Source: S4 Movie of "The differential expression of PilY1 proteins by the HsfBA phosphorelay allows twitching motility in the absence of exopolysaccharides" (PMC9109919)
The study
The authors use genetics to study twitching motility in the bacterium Myxococcus xanthus, which is powered by type IV pili that extend, bind a substrate and retract. Exopolysaccharide (EPS) is the usual substrate. M. xanthus also has a second, pilus-independent system called gliding.

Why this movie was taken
It is one of a set comparing mini colonies of different strains. This strain is ΔepsW ΩcglB hsfA*: it lacks EpsW, a regulator needed for EPS production, and CglB, a gliding protein, and carries a point mutation in hsfA, which encodes a transcriptional regulator (T288A substitution). The greyscale images show part of a mini colony and the bare surface beside it; no fluorescent marker is described. According to the methods, cells sit on a 1% CYE agarose pad and are imaged with a 40× objective at room temperature. Single panel, one frame every 30 s, printed clock 00:00 to 31:00 (min:s). Scale bar 5 µm.

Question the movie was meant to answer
How do cells of this strain behave within the group and at the colony edge, and does the edge change position over time?

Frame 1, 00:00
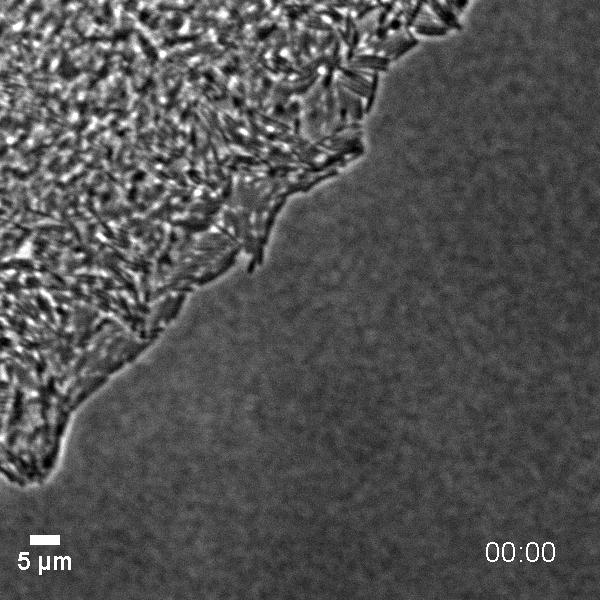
Myxococcus xanthus cells, flexible rods several micrometres long, are packed into a mini colony bordering bare agarose. Twitching normally works by extending type IV pili from the leading pole, binding a substrate, usually exopolysaccharide (EPS) on neighbouring cells or left on the surface, and retracting to pull the cell forward. This strain should make little EPS without EpsW, and loss of CglB disables gliding, so any active translocation here most likely depends on pili. The experiment therefore asks whether the altered regulator HsfA (T288A) lets pili move cells despite the EPS defect, perhaps by changing expression of another substrate, and whether that movement stays inside the group or pushes the edge outward.

At the start, the colony is cohesive: no isolated cells lie on the agarose beyond its edge. The interior is crowded and probably multilayered, with cells pointing many ways or seen as overlapping, short profiles. Near the margin, where the layer thins, rods lie side by side in small bundles, some along the boundary and others pointing outward, and a few project at a notch midway along the edge. The blunt lobes could reflect earlier spreading, or simply growth and crowding; one frame cannot separate these or show which cells are moving.

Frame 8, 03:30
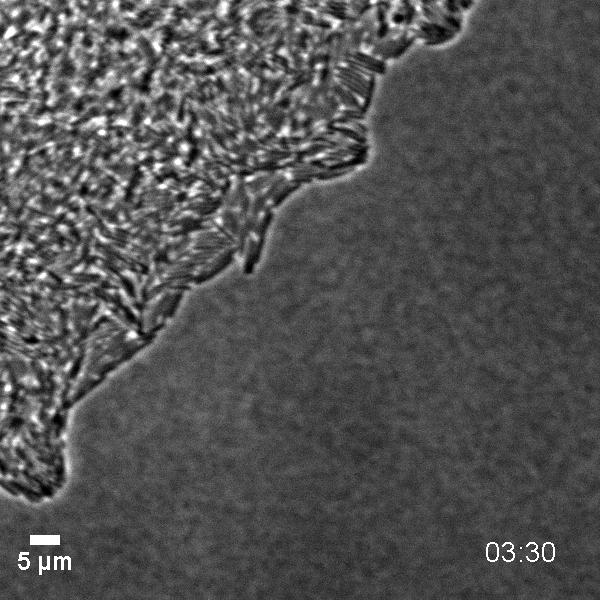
Cells are actively moving inside the group, and some of that motion already reaches the edge. In the crowded interior, the arrangement of rods keeps changing between 30 s frames and few cells can be followed, whereas flat patches of side-by-side rods near the notch keep nearly the same pattern, so a focus shift alone is unlikely. Growth, with a doubling time of hours, is far too slow. With gliding disabled, pilus retraction against neighbouring cells is the likely motor; in the companion movie of a strain lacking both pili and CglB, packed cells stay put. This movie shows no pili and cannot identify what they bind.

The edge responds locally. The lowest lobe advances about 3 µm as a packed group, the lobe above the notch about 1.5 µm as its pointed tip fans out, and the uppermost lobe about 1 µm; the margin between the lobes holds, including the rods projecting at the notch. Just inside the upper margin, splayed cells realign into a parallel stack. No cell leaves alone, as expected if cells pull on or adhere to one another, with interior movement perhaps pushing the lobes outward.

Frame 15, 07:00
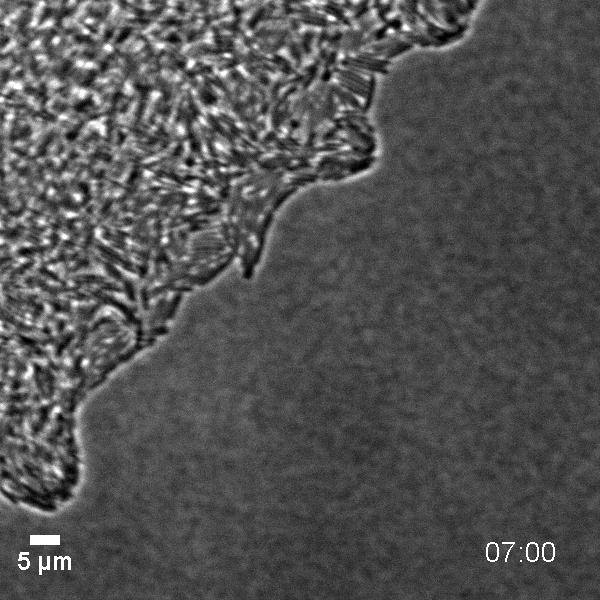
Motion inside the group continues, and the colony is gaining ground where dense, multilayered cells reach its border. The lowest lobe widens and lengthens by about 2 µm in small steps, while the lobe above the notch swells by about 1 µm, at an even pace, as its rods change from a fanned bundle into a rounded, curved pack. The rods projecting at the notch hardly move, so this is not stage drift.

Active cells in the interior are probably pulling on one another by pilus retraction and crowding outward, so the front bulges collectively. Thin, side-by-side patches respond less: the parallel stack below the uppermost lobe persists, as does the patch beside the notch. Jamming, adhesion or too few pilus-binding sites could each hold them in place. They are not permanently fixed, though: in the flat patch above the lowest lobe, straight rods become an arched bundle. Still no cell separates onto bare agarose, consistent with movement that depends on neighbours.

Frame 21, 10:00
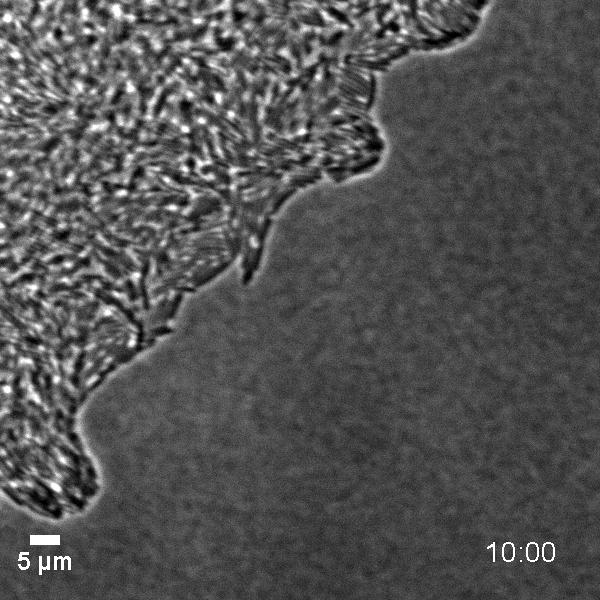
Crowded cells keep the colony edge moving outward, most clearly at the lowest lobe. Its outer flank advances about 3 µm at a steady rate of roughly 1 µm per minute, while its neck stays almost fixed, so cells have probably been fed into the tip rather than the whole margin shifting. Many rods there now lie along the direction of extension. Pilus pulling between neighbours could align them and drive this, with crowding pressure from behind as an alternative or addition. The other two lobes gain only about 1–1.5 µm, and the notch rods under 1 µm.

Inside, rods keep exchanging places. From about 09:00, short, mixed profiles deep in the colony give way to longer, locally aligned ones, suggesting cells tip flat or stream together. Behind the notch, the flat side-by-side patch becomes more extensive, perhaps because overlying cells moved away. The arched bundle above the lowest lobe keeps its outline, but the rods beneath it shift, with brighter, shorter profiles nearer the margin. Order is therefore longer-lived in these flat patches than in the crowded interior. No cell has left the group.

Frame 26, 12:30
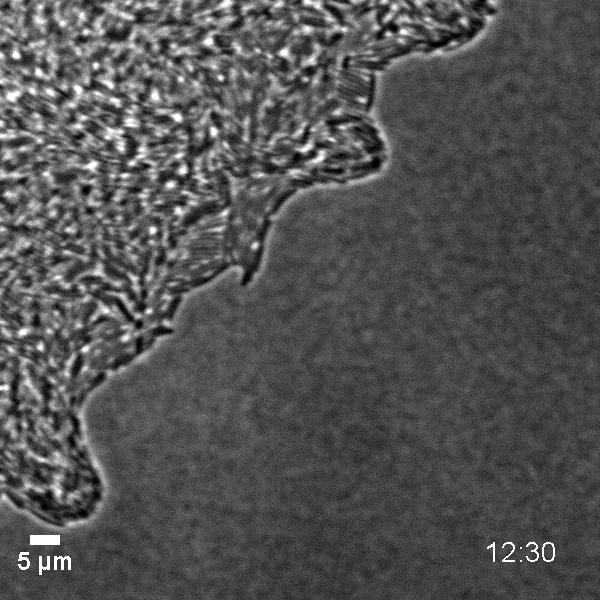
Rods keep moving vigorously within the group, but somewhat less of that motion now becomes spreading. The lowest lobe gains about 1.5 µm, half of it by 11:00, which is about two thirds of its earlier rate. Its rods, previously pointing along the extension, become more mixed, and those at the tip curve along the border. In the lobe above the notch, cells likewise wrap around the rim and smooth its underside with under 1 µm of outward gain. The uppermost lobe advances about 1–1.5 µm as its rods turn from side-on stacks to lie more nearly along the edge.

Edge-following rods would push outward less and may be held by adhesion or surface tension of the liquid at the margin, so reorientation could explain the slowdown; a reduced supply of cells from behind could too.

The interior pattern still changes between successive frames, while the parallel stack and striped patch near the notch persist, with the projecting rods still anchored between lobes. Motility is therefore not failing; cells remain together, and none escapes.

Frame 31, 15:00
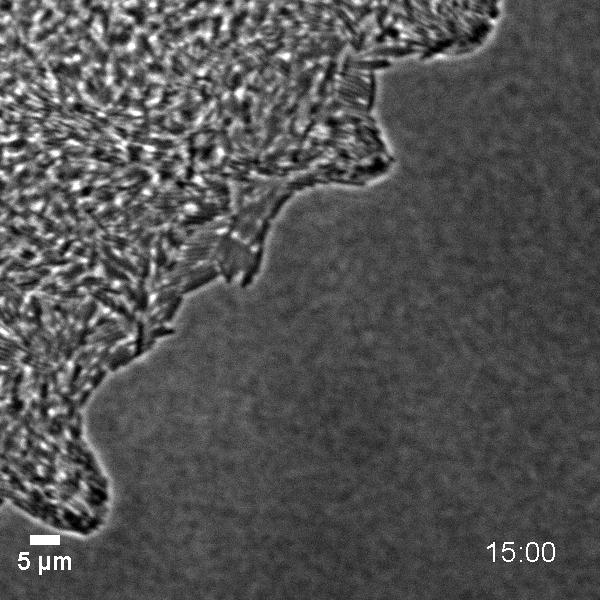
Cells keep rearranging inside the colony, and spreading picks up again at the lowest lobe, which gains about 2 µm, while the other two gain about 1–1.5 µm. The lowest lobe grows toward its outer corner and the lobe above the notch sharpens to a point, so small groups of cells seem to push or pull their way out locally, deforming the smooth rims formed earlier.

The flat patch at the notch is less fixed than it looked. From about 13:00 a seam opens between the striped stack and the projecting rods, and by 15:00 a small block of aligned rods lies there, its tips nearly level with the anchored ones. These cells move as a unit, suggesting lateral adhesion or coordinated pilus pulling on shared neighbours; pressure from behind could also shift them.

Deeper in, rods form long aligned bands that keep changing, probably transient streams. The parallel stack below the uppermost lobe persists, and no cell escapes, so motility still appears tied to cell contact.

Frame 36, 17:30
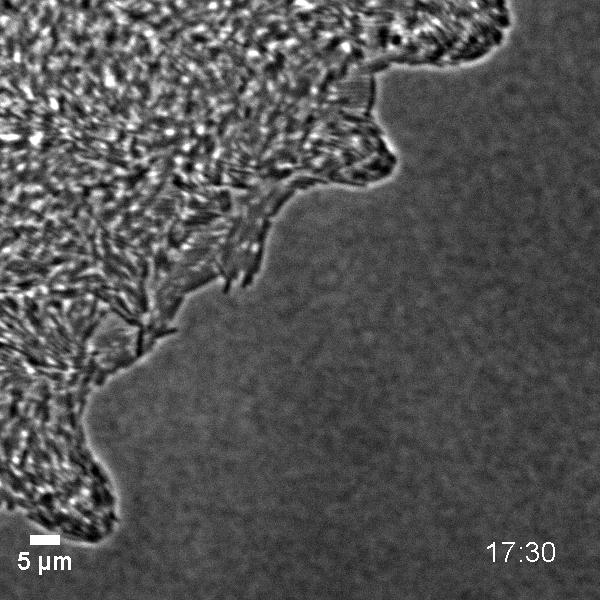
The colony keeps spreading through its crowded lobes. The lowest and uppermost lobes each advance about 1.5–2 µm in small steps, and the underside of the uppermost lobe also swells outward. The lobe above the notch gains less than 1 µm and becomes blunter, so the point it had formed did not lead to a breakout. Pilus pulling between neighbours, with crowding behind the front, still explains this group advance better than individual cells moving onto agarose.

The seam at the notch closes by about 16:00. The small block of rods rejoins the projecting cells, whose tips extend only about 1 µm or less, so lateral contact is lost and restored without freeing any cell. From about 16:30, a flat, quiet patch appears between the notch and the lowest lobe, bordered by splayed long rods; overlying cells probably moved off it. Deeper cells still rearrange between frames, so thin patches alternate with active multilayers as cells redistribute within the group.

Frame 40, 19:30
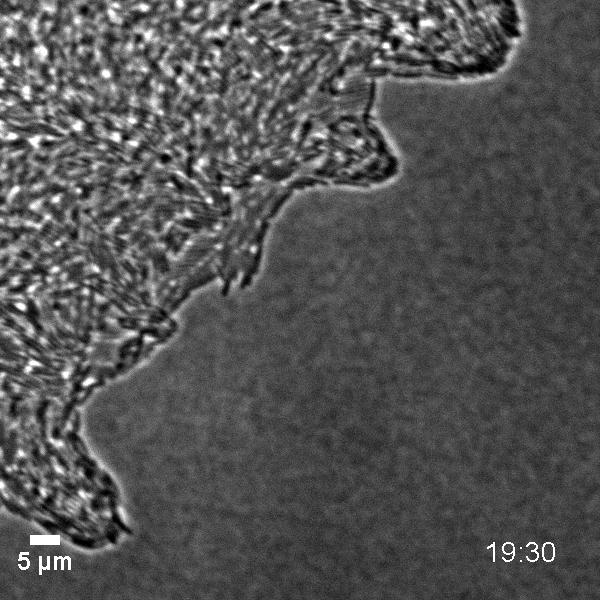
The colony is still spreading as a group, and cells are now streaming into margins that had thinned. The uppermost lobe speeds up: its front advances about 2 µm and its underside about 2–4 µm, most toward the outer corner, where rods line up along the border. The lowest lobe gains about 1–1.5 µm, and from 19:00 one rod pokes 1–2 µm beyond its tip with its rear still in the pack. Neighbours may be pushing it out, or holding it back through adhesion or pilus contacts.

Between the notch and lowest lobe, rods enter the quiet patch from 18:00 and collect along its outer rim. The single rod projecting there becomes part of a small pointed bundle by 18:30, then a blunt one, with almost no outward gain. A long diagonal stream also forms inside, and by 19:30 its cells cut across the upper part of the striped stack.

The middle lobe gains only about 0.5 µm as the layer in and behind it appears to thin, consistent with weaker supply from behind. The notch rods stay anchored.

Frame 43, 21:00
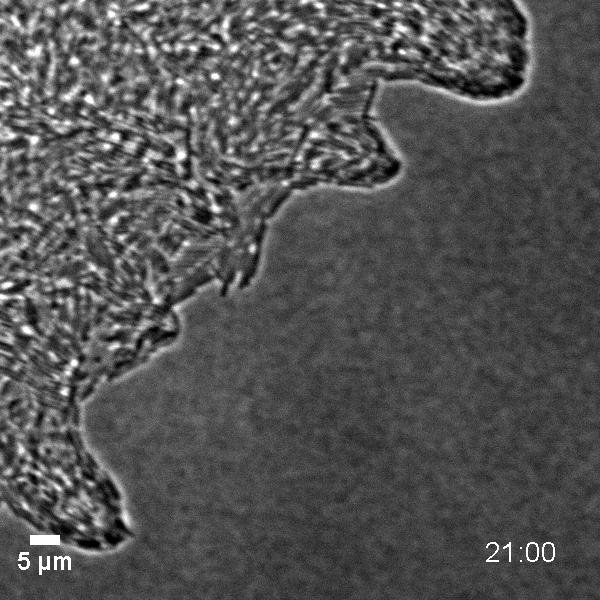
Cells inside the colony keep crowding outward, and the uppermost lobe now spreads fastest. Its underside and outer corner swell by about 3–4 µm in steady steps while its front gains 1–1.5 µm, so the lobe broadens and turns toward the open agarose rather than simply lengthening. Rods pack densely at its rim, consistent with continued supply from behind, driven by pilus pulling between neighbours or by the pressure this creates.

The rod poking from the lowest lobe does not escape: its tip stays almost in place while neighbouring cells fill in around it, making a pointed corner. Holding by neighbours now seems more likely than steady pushing, though adhesion and pilus contacts remain indistinguishable. More rods also refill the quiet patch above this lobe, with under 1 µm of edge gain.

Behind the notch, cells form a broad arch at 20:00 that is soon disrupted, while the striped stack and projecting rods persist. Vigorous interior rearrangement therefore still bypasses these anchored cells.

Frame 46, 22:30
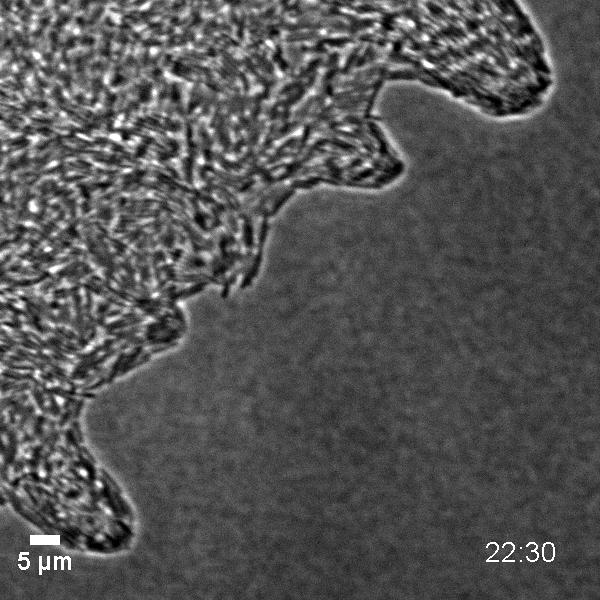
The uppermost lobe remains the main outlet for spreading. Its outer flank and tip advance about 3–4 µm in even steps, approaching 3 µm per minute at the tip, while many rods inside line up obliquely along the lobe. Aligned cells could transmit pilus-driven pulling or crowding pressure toward the front more effectively. The lowest lobe gains 1 µm or less as its pointed corner rounds off, so the rod that poked out is now absorbed into the pack. The middle lobe barely moves, and the blunt bundle below the notch gains up to 1 µm as rods cluster densely at its tip.

Behind the notch, rods curve into a broad arch by 22:00 that persists through 22:30, probably a stream turned by crowded neighbours. The striped stack shrinks and loses its pattern as cells invade or cover it, and rods move into the smooth patch beside the projecting cells. The earlier suggestion that interior movement bypasses this whole region no longer holds: only the projecting tips stay put. No cell escapes.

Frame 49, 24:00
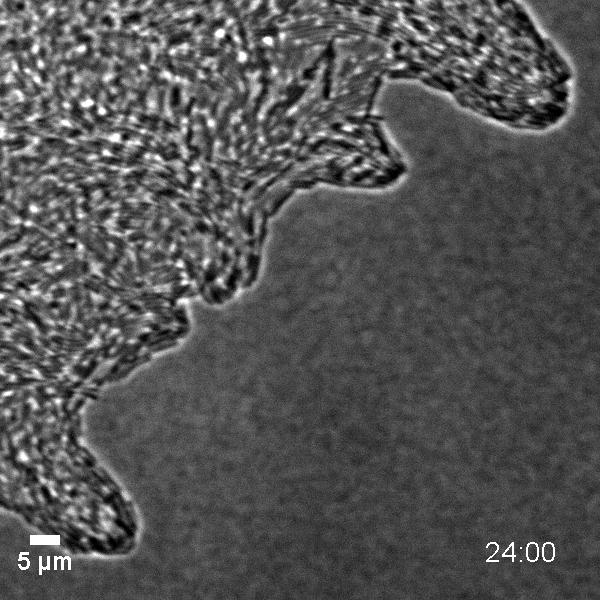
The notch, long the quietest stretch of margin, becomes a spreading site as rods arrive from behind. By 23:00 cells crowd between and beside the anchored projecting rods, and by 23:30 they fill the gaps to form a dense, rounded pack, 2–3 µm beyond the old border in the gaps but under 1 µm beyond the anchored tips. The anchored tips therefore did not mark a fixed boundary. The arch behind the notch loosens meanwhile, and its outer rods slant toward the new pack. It may be the source, with pilus pulling on neighbours or crowding pressure driving the cells out.

The uppermost lobe still spreads fastest, its outer corner advancing about 4–5 µm in steady steps, roughly 3 µm per minute. Its underside near the base has stopped, so it now lengthens as a finger instead of broadening. Behind its base, a thin patch of fine parallel rods spreads, crossed by a few darker, probably overlying rods, so cells may be draining into the lobe. The middle and lowest lobes and the blunt bundle below the notch gain under 1 µm. No cell escapes; which margin advances probably depends on local supply.

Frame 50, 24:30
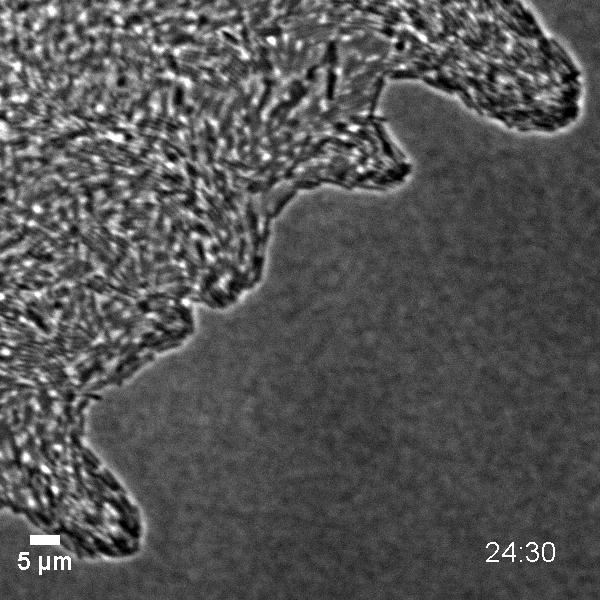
The colony keeps feeding rods toward its margin, and the notch pack consolidates. Behind it, the arch that had loosened now reads as a curved band whose outer rods slope more steeply into the pack, strengthening the idea that it supplies this site. The separate rods at the pack's rim close up into a nearly continuous front, and the indentation beside the formerly anchored rods fills in. Pilus pulling between neighbours could draw them together, though crowding from behind would look similar.

The uppermost lobe again leads, its tip advancing about 1.5 µm once a half-micron shift of the whole field, shared by the bare agarose and the still rods at its base, is allowed for. On the same basis the lowest lobe gains about 0.5 µm and the middle lobe and notch rim even less, so what looks like general spreading there is mostly that shift. Rods also fill the pale gap remaining in the quiet patch above the lowest lobe. No cell leaves the group.

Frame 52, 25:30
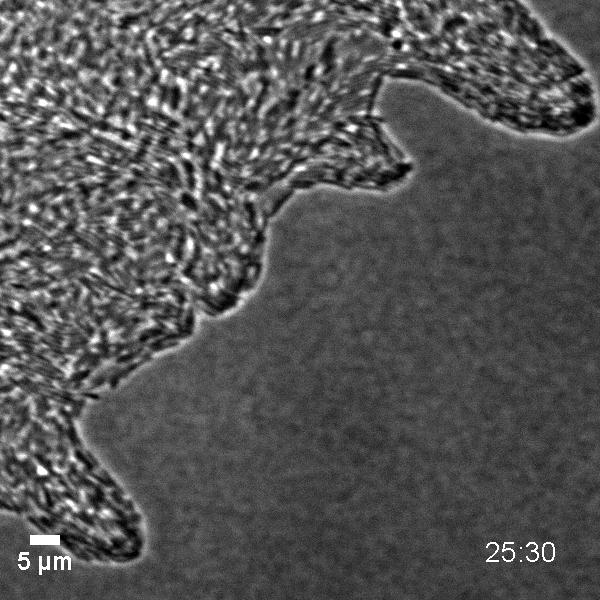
The uppermost lobe is still being extended by its packed cells, whose tip advances about 3 µm over the agarose in two similar steps. Rods at its base keep their place relative to the agarose, and the middle lobe gains only about 0.5 µm, so this is spreading rather than drift. Along the underside near the base, rods line up with the border, while some dark, probably overlying rods on the thin patch behind it change position by 25:30. Cells are therefore still moving there, though their entry into the lobe cannot be followed.

The arch behind the notch is a smooth band of fine parallel rods at 25:00, then breaks into crossing blocks and short, mixed profiles by 25:30. Rods pulling on different neighbours, or climbing over one another, could disrupt it. The notch pack gains only about 1 µm at its lower rim, so its supply from the arch may be brief, not steady. The lowest lobe gains about 1 µm, and no cell escapes.

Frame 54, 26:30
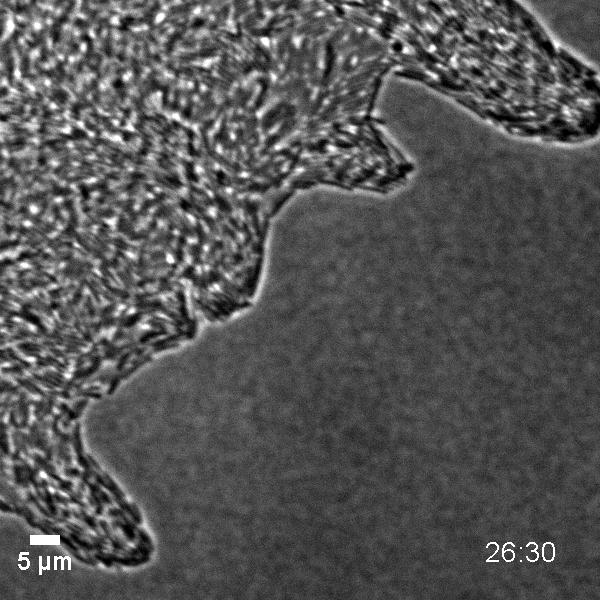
Packed cells continue to spread at both ends of this margin. The uppermost lobe's tip reaches the limit of the field, so its full advance can no longer be measured. Its underside gains about 1 µm, and a shoulder of rods swells its outer flank by 26:30. The lowest lobe, slow recently, advances about 1.5–2 µm in two steps while the middle lobe barely shifts, so drift is not the explanation.

The notch pack changes shape more than size. Its round front becomes a straight flank meeting a sharp corner, about 1–2 µm ahead locally, as rods line up along the border. Adhesion or pilus pulling between neighbours could align them, as could surface tension at the margin.

Behind it, the long diagonal bands give way to shorter, mixed profiles, while the thin patch behind the middle lobe widens inward, probably as overlying cells leave. A pale gap also reopens above the lowest lobe, so its filling was temporary. No cell separates.

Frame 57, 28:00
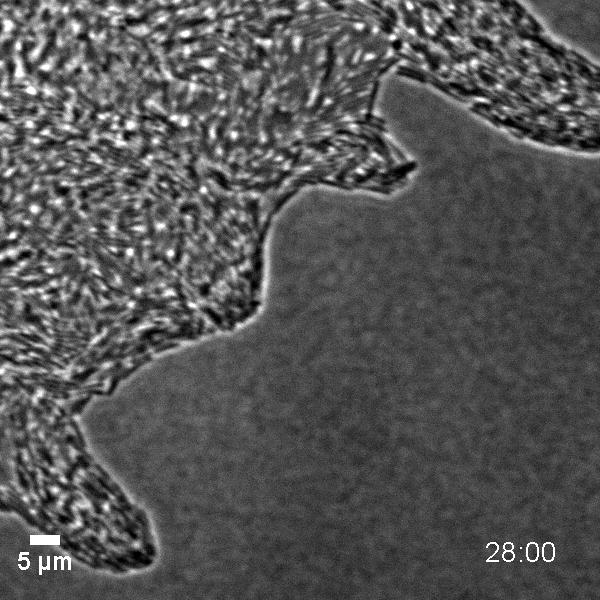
The crowded cells close a cleft in the margin while spreading continues at the lobes. The notch pack's underside advances about 2 µm and its sharp corner rounds off, and by 28:00 the pack merges with the blunt bundle below it into one nearly continuous front. Fine parallel rods also refill the pale gap above the lowest lobe. Pilus pulling between neighbours could draw the two groups together, though crowding or surface tension might smooth the join just as well.

Behind this site, rods re-form a long, curved diagonal band at 27:00–27:30, which partly breaks up by 28:00. Its return as the notch advances fits an intermittent supply, although no individual rods can be traced into the pack.

Cells keep filling the uppermost lobe, whose visible underside swells about 1–2 µm as its front runs out of the field. The lowest lobe gains about 1 µm. At the middle lobe's tip a dark rod juts out by under 1 µm but stays attached, so no cell escapes.

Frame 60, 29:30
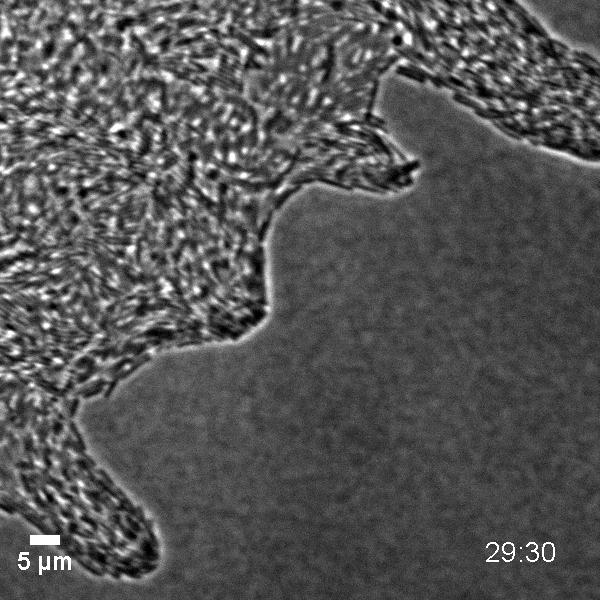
Packed cells continue to advance the margin together. The notch pack's corner and underside gain about 1.5–2 µm in small steps, as dark rods line up along its lower rim from 28:30. The uppermost lobe's visible underside swells about 1–1.5 µm, and its outer flank also shifts outward; rods at its base and the middle lobe's tip barely move, so drift does not explain this.

Behind the notch, the curved band re-forms at 28:30–29:00, then kinks by 29:30 into a fan of rods converging from different directions. Cells pulling on different neighbours could bend a stream this way, as could crowding. Its return alongside notch advance again suggests supply, but no rods can be followed into the pack.

Just above the lowest lobe, fine parallel rods give way to sparser, splayed ones with pale gaps, so this layer is thinning while the lobe itself gains about 1 µm. A few rods protrude there, yet all remain attached, keeping spreading collective.

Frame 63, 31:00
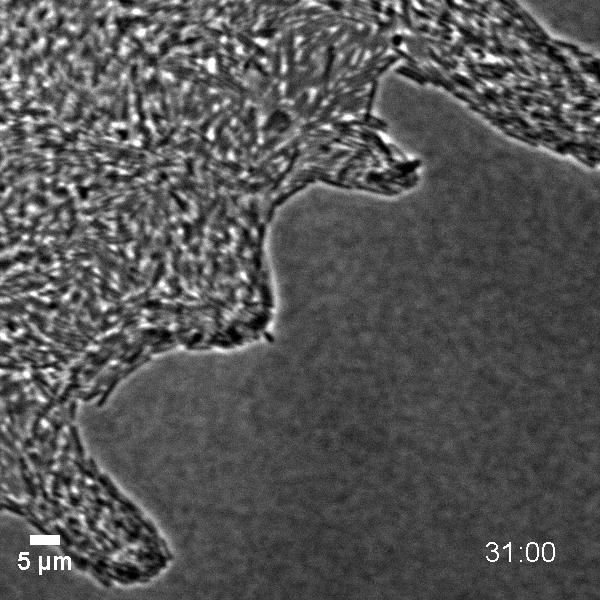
Packed cells are still carrying the margin outward as the movie ends. The notch pack now advances most among the fronts still in view: its lower corner gains about 2–2.5 µm as its slanted underside fills out, while the lowest lobe gains about 1–1.5 µm in even steps. The visible underside of the uppermost lobe and the middle lobe gain under 1 µm. At 31:00 a short dark rod juts from the notch corner, apparently still touching the pack; earlier protruding rods were held or absorbed, but this one's fate is unknown.

Behind the notch, the fan of rods dissolves into mixed profiles with short-lived bands. Longer, splayed rods appear at the lowest lobe's base as its tip extends, so cells there may be thinning as they feed forward.

Overall, this strain moves vigorously within the group and spreads unevenly as lobes, with no clear escape by single cells. That fits pili pulling on neighbours despite the EPS defect, though the movie cannot identify the substrate or show that HsfA is responsible.

